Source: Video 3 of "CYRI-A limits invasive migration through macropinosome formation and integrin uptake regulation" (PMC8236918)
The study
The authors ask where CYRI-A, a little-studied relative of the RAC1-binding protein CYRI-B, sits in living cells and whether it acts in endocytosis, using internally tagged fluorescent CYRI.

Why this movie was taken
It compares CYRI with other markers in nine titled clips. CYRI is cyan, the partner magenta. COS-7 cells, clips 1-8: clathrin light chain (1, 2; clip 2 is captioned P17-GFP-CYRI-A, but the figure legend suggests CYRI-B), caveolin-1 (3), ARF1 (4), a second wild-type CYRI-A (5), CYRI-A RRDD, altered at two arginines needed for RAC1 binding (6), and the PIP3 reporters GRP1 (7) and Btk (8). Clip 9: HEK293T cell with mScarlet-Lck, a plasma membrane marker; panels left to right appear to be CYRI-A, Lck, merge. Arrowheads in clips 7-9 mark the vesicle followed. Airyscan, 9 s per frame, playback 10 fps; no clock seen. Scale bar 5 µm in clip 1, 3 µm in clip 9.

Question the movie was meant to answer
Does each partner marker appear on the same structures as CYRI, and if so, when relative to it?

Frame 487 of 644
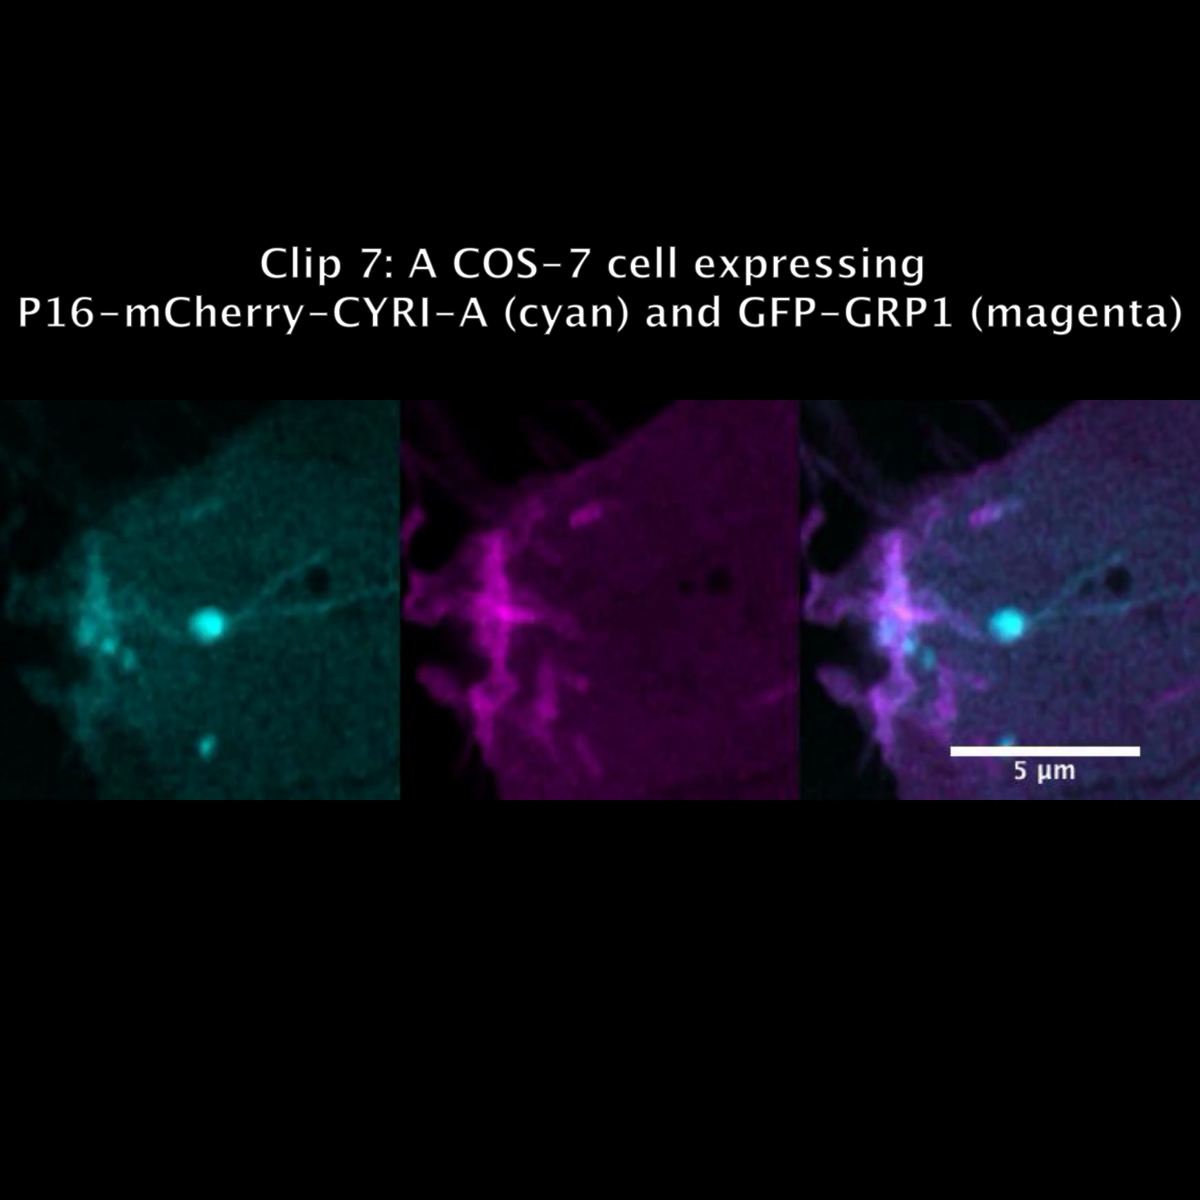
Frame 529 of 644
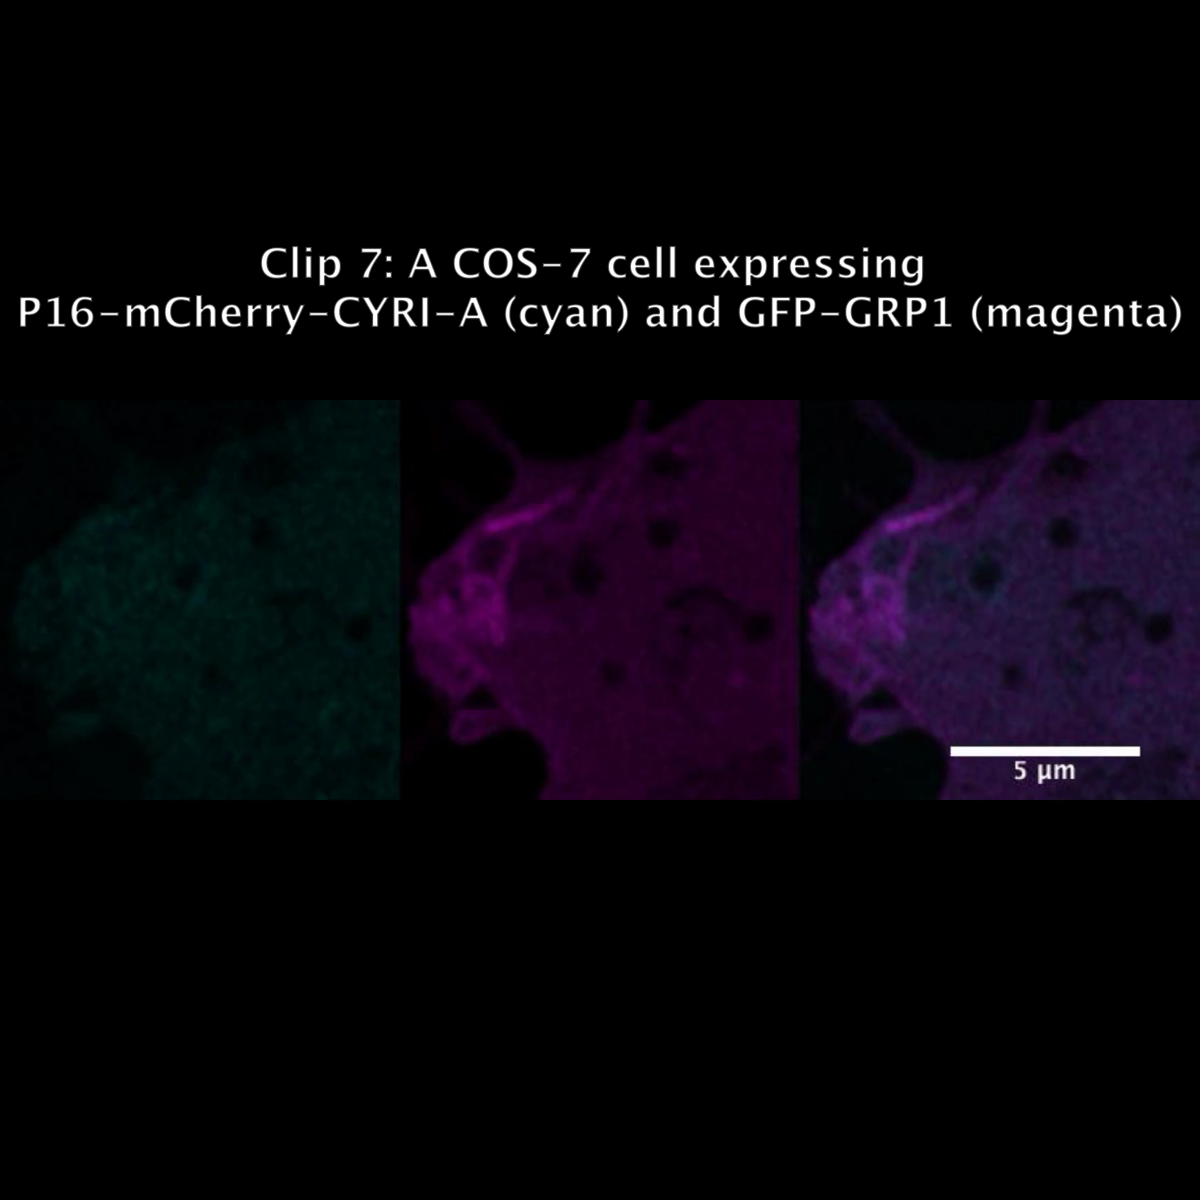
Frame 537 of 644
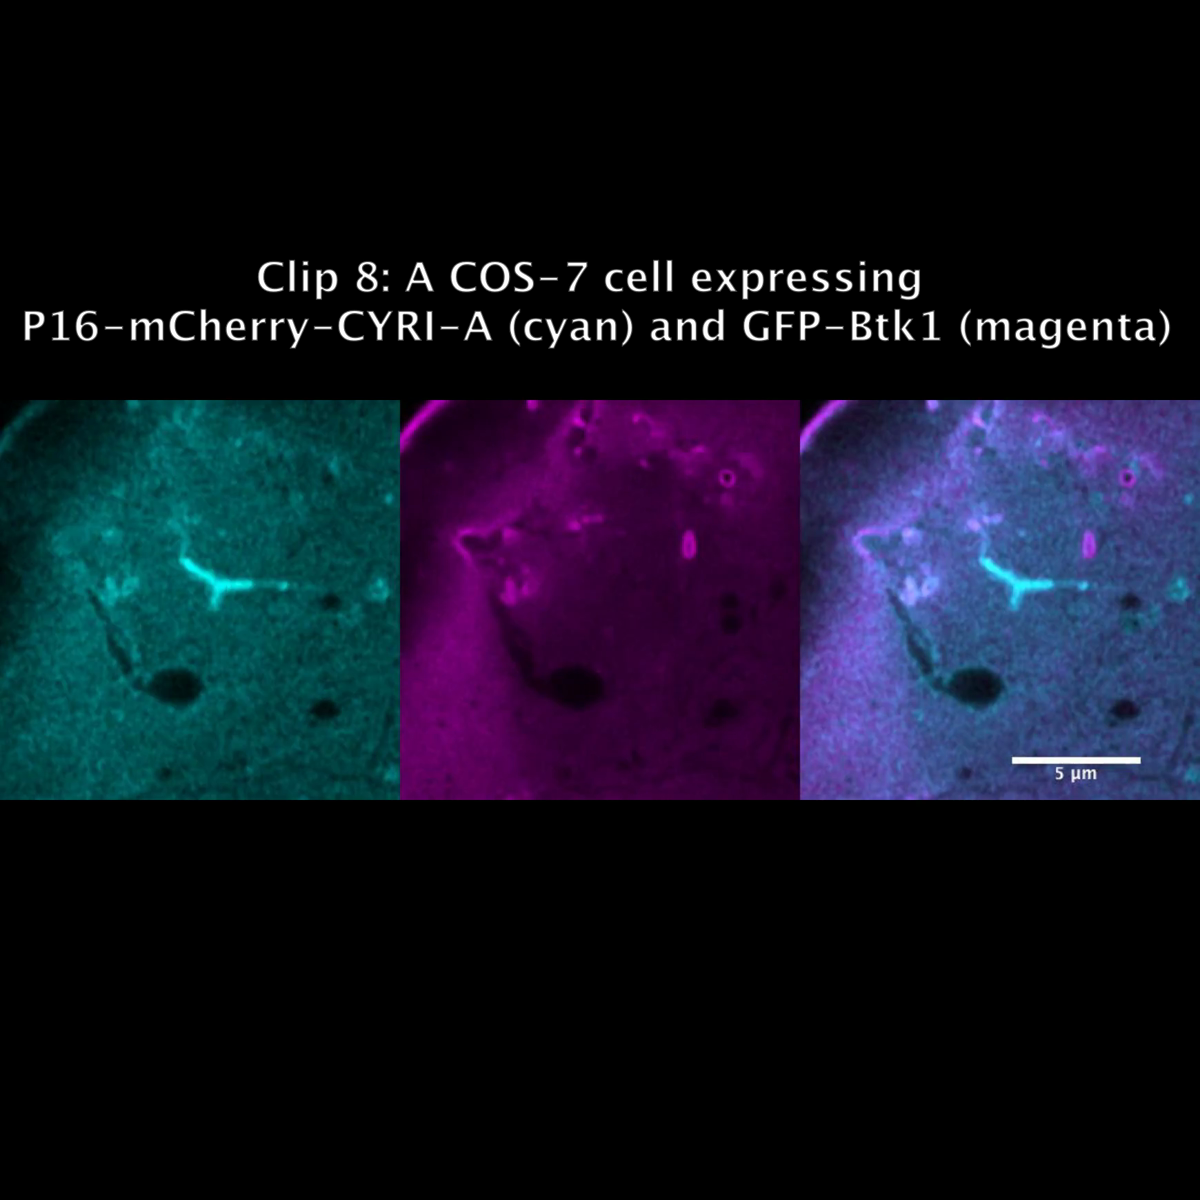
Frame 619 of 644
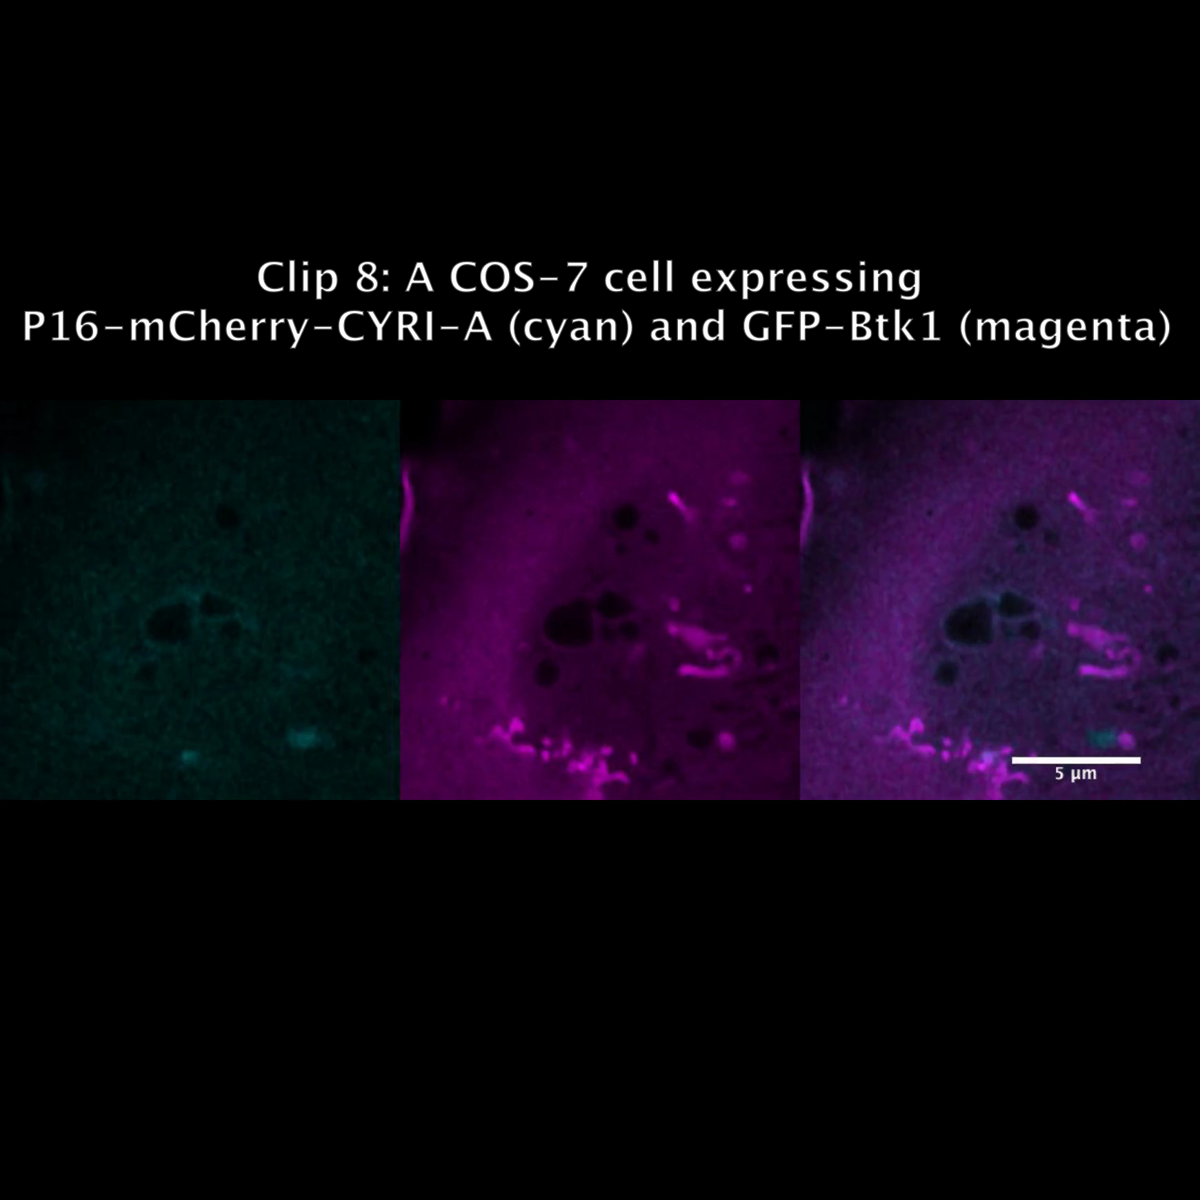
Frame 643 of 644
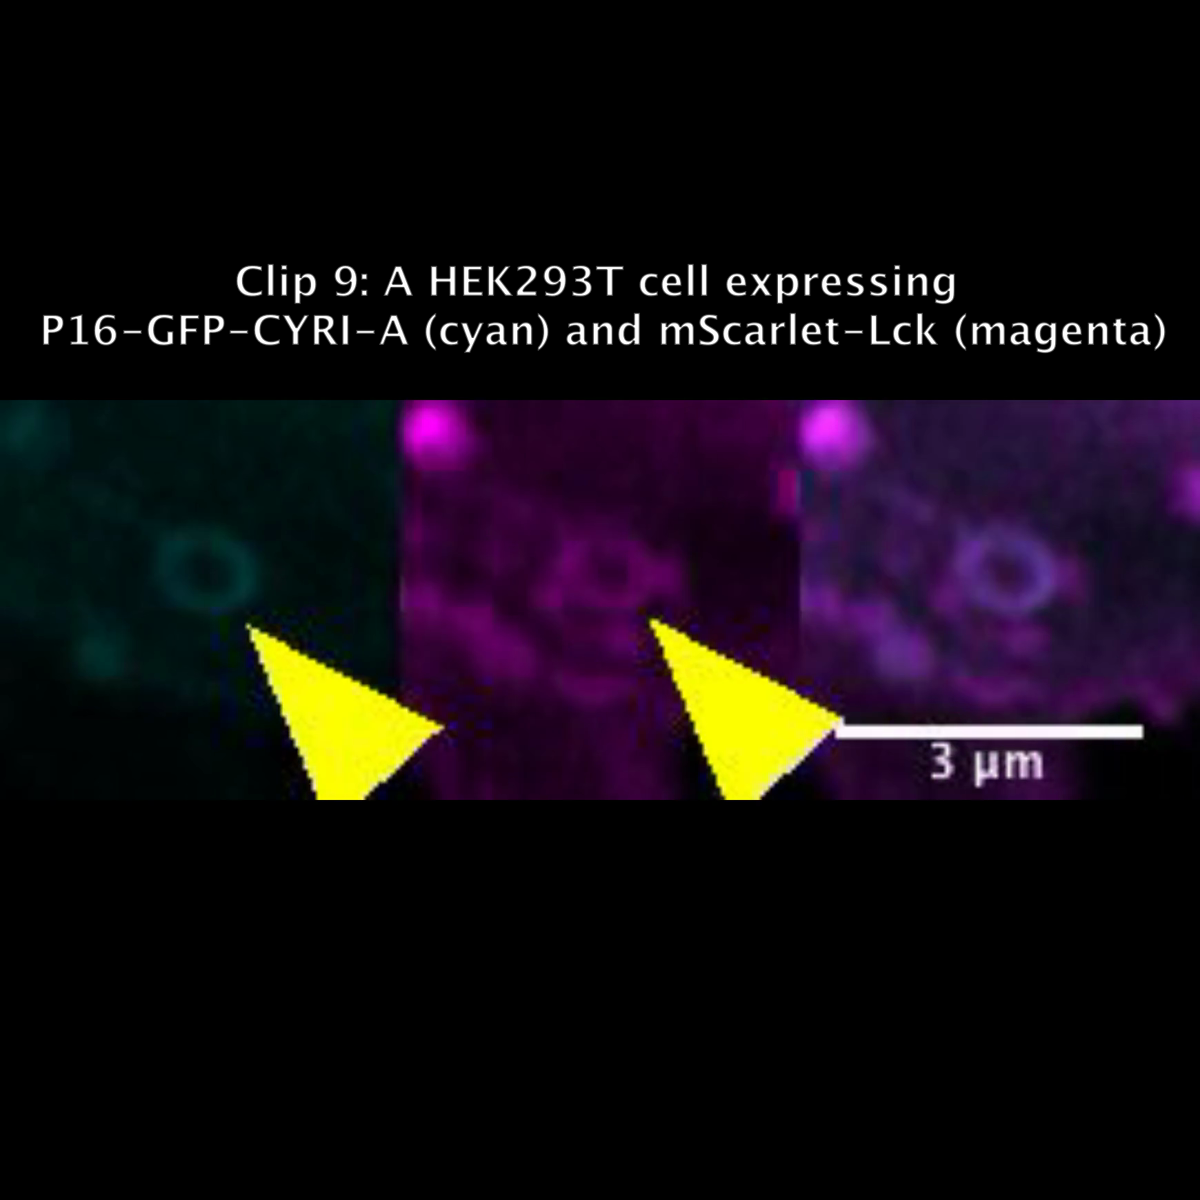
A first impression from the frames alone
One internal vesicle pulses repeatedly with PIP3, and CYRI-A follows each pulse. The same void is unlabelled at 537, carries both markers at 551 and 569, is bare at 587, is outlined mainly by Btk at 606 and has faded at 619. The full notes record five Btk pulses 1.8-3 min apart, each followed by a CYRI-A peak about 20-55 s later, and a sixth starting at the end. A single pass through uptake would predict one PIP3 burst, so repetition suggests an excitable or delayed-feedback circuit on an internal membrane. Inference: PIP3 and RAC1 signalling recruit CYRI-A, which then damps RAC1. RAC1 and actin are unlabelled. If the vesicle still opens outside, it may instead be sampling plasma-membrane waves.

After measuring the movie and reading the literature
One internal vesicle pulses repeatedly, inhibitor trailing lipid
In one vesicle of one cell, a lipid signal (PIP3) rose six times in 13 minutes and the RAC1-binding protein CYRI-A rose after each of the first five by about half a minute; the paper plots only the first round, and why it repeats is untested.

Needed tests that could not be run come first: no fluid dye or volume shows whether this vesicle is sealed, neither RAC1 nor actin is labelled in the clip, and nothing was perturbed. Mechanism is therefore open.

Macropinocytosis is usually drawn as a single pass: PIP3 rises on a cup, RAC1 and actin follow, CYRI-A arrives, the vesicle matures. One vesicle in one COS-7 cell (clip 8) does something else. The figure's time stamps tie frame 549 to 1:48, so kept frames are 18 s apart.

I followed one dark void through all 44 kept frames and measured both markers at its rim against cytosol. It is bare for 90 s. The PIP3 reporter Btk then peaks at 108, 216, 342, 522 and 648 s, with a sixth rise at the end. CYRI-A peaks after each of the five, at 162, 252, 378, 540 and 684 s. The cross-correlation is highest, 0.81, at 36 s (surrogate p about 0.0002). The rim becomes nearly bare in both channels before rounds 4 and 5 while the void stays in view. Before that CYRI-A only dips, to about 3, between rounds. A neighbouring void is flat, but is well fitted only for rounds 4 and 5. Alternating channels on one rim argue against focus and bleed-through.

Support elsewhere is partial. In Video 4 clip 2, with actin labelled, a vesicle shows six CYRI-A bursts in 15 minutes while a control void stays flat, but it leaves the plane at least once, so its identity is inferred; its neighbour shows no clear lag. In the one other PIP3 clip I stepped through, a Btk ring stays bright about 200 s without a CYRI-A ring. Videos 1 and 7 were viewed too coarsely to exclude repeats.

The best reading is recurrent PI3K signalling on one macropinocytic compartment, with CYRI-A drawn in each time. The compartment may well be unsealed: it carries tubules and an early extension towards the edge. Surrounding Btk patches did not rise with it, a mild argument against simple sampling of surface activity. That CYRI-A ends each pulse or sets the interval is not shown.

Fig S3 reports the delay and plots only the first round; keyword searches of the text found no mention of recurrence. I did not open Figs 5-7 as images. The nearest paper I opened, PMC12444860, reports repeated PI3K pulses on neutrophil phagosomes and explains them by re-opening; actin flashes on phagosomes are also known. What remains new is CYRI-A trailing each repeat, in one vesicle: a new case of a known kind.

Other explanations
1. Vesicle still open or re-opening. For: a dark tubule runs from it towards the edge at 537-541, tubules and fans stay attached, it flattens at 583-589 and is indented at 609-613; pulsing neutrophil phagosomes are explained this way. Against, weakly: the rim is bare at 0-90 s when surrounding Btk patches are most abundant (about 4-7% of far field), and the visible part of the correlation with field Btk is about -0.3. That negative value is partly driven by this early window, and the post-549 value was cut off in the output. No dye. About 45%. 
2. Fusion of fresh PIP3-rich macropinosomes. For: attached rings change through the clip. Against: Btk rises around the rim, falls below cytosol, and fitted radius shows no stepwise growth. About 12%. 
3. Focus or different vesicles in clip 8. Against: void in view throughout, channels out of step. The control void is weak before about 504 s. About 5%. 
4. Bleed-through. Against: CYRI-A-bright frames 579 and 613 have no Btk rim. Below 1%. 
5. Overexpressed CYRI-A or PH probe creating or distorting the rhythm. Untested; affects meaning, not the observation.

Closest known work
Nearest: PMC12444860 (opened by keyword). PHAkt-eGFP repeatedly fades and returns on about 12% of zebrafish neutrophil phagosomes, PI3Kgamma dependent, attributed to re-opening and re-closing. Same: repeated class I PI3K bursts on one internal compartment. Differs: neutrophils with prey, pulses many minutes apart in its example, no CYRI. Left as new: CYRI-A trailing each repeat, on one fluid-filled vesicle of one COS-7 cell. 
PMC2920849 (opened by keyword): repeated actin flashes on Cryptococcus phagosomes; cites Yam & Theriot 2004 and Liebl & Griffiths 2009 (not opened). Same: recurring actin. Differs: cargo, no PIP3/CYRI timing. 
PMC8236918 (source, opened): single PIP3 -> CYRI-A and actin -> CYRI-A sequences. 
PMC10212538 (CYRI review, opened by keyword): no passage on oscillation found. 
PMC3260314 (abstract only): two waves of phagosomal PI3P; different lipid. 
PMC5813501, PMC8479871 (abstracts only): PIP3 self-amplification in cups and excitable waves at the cell surface.

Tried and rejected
Automatic void segmentation lost the vesicle at 553-581; replaced by hand-placed centres with radial edge finding. Focus, exchange, bleaching, saturation, looping and bleed-through checked. Field-wide Btk as driver did not track the vesicle, but the output was truncated. Repeat search in V1, V7, V8 was coarse. V4 vesicle B gave no support for a fixed lag (r -0.16 at 0 s, drifting up to 0.47 at +108 s). V4 vesicle A correlation is broad (0.62 at 0 s, 0.72 at +9 and +18 s), and the V4 control void also has r=0.46 at 0 s from shared small fluctuations, so the V4 lag is weak evidence. V6 (latrunculin) opened but not analysed.

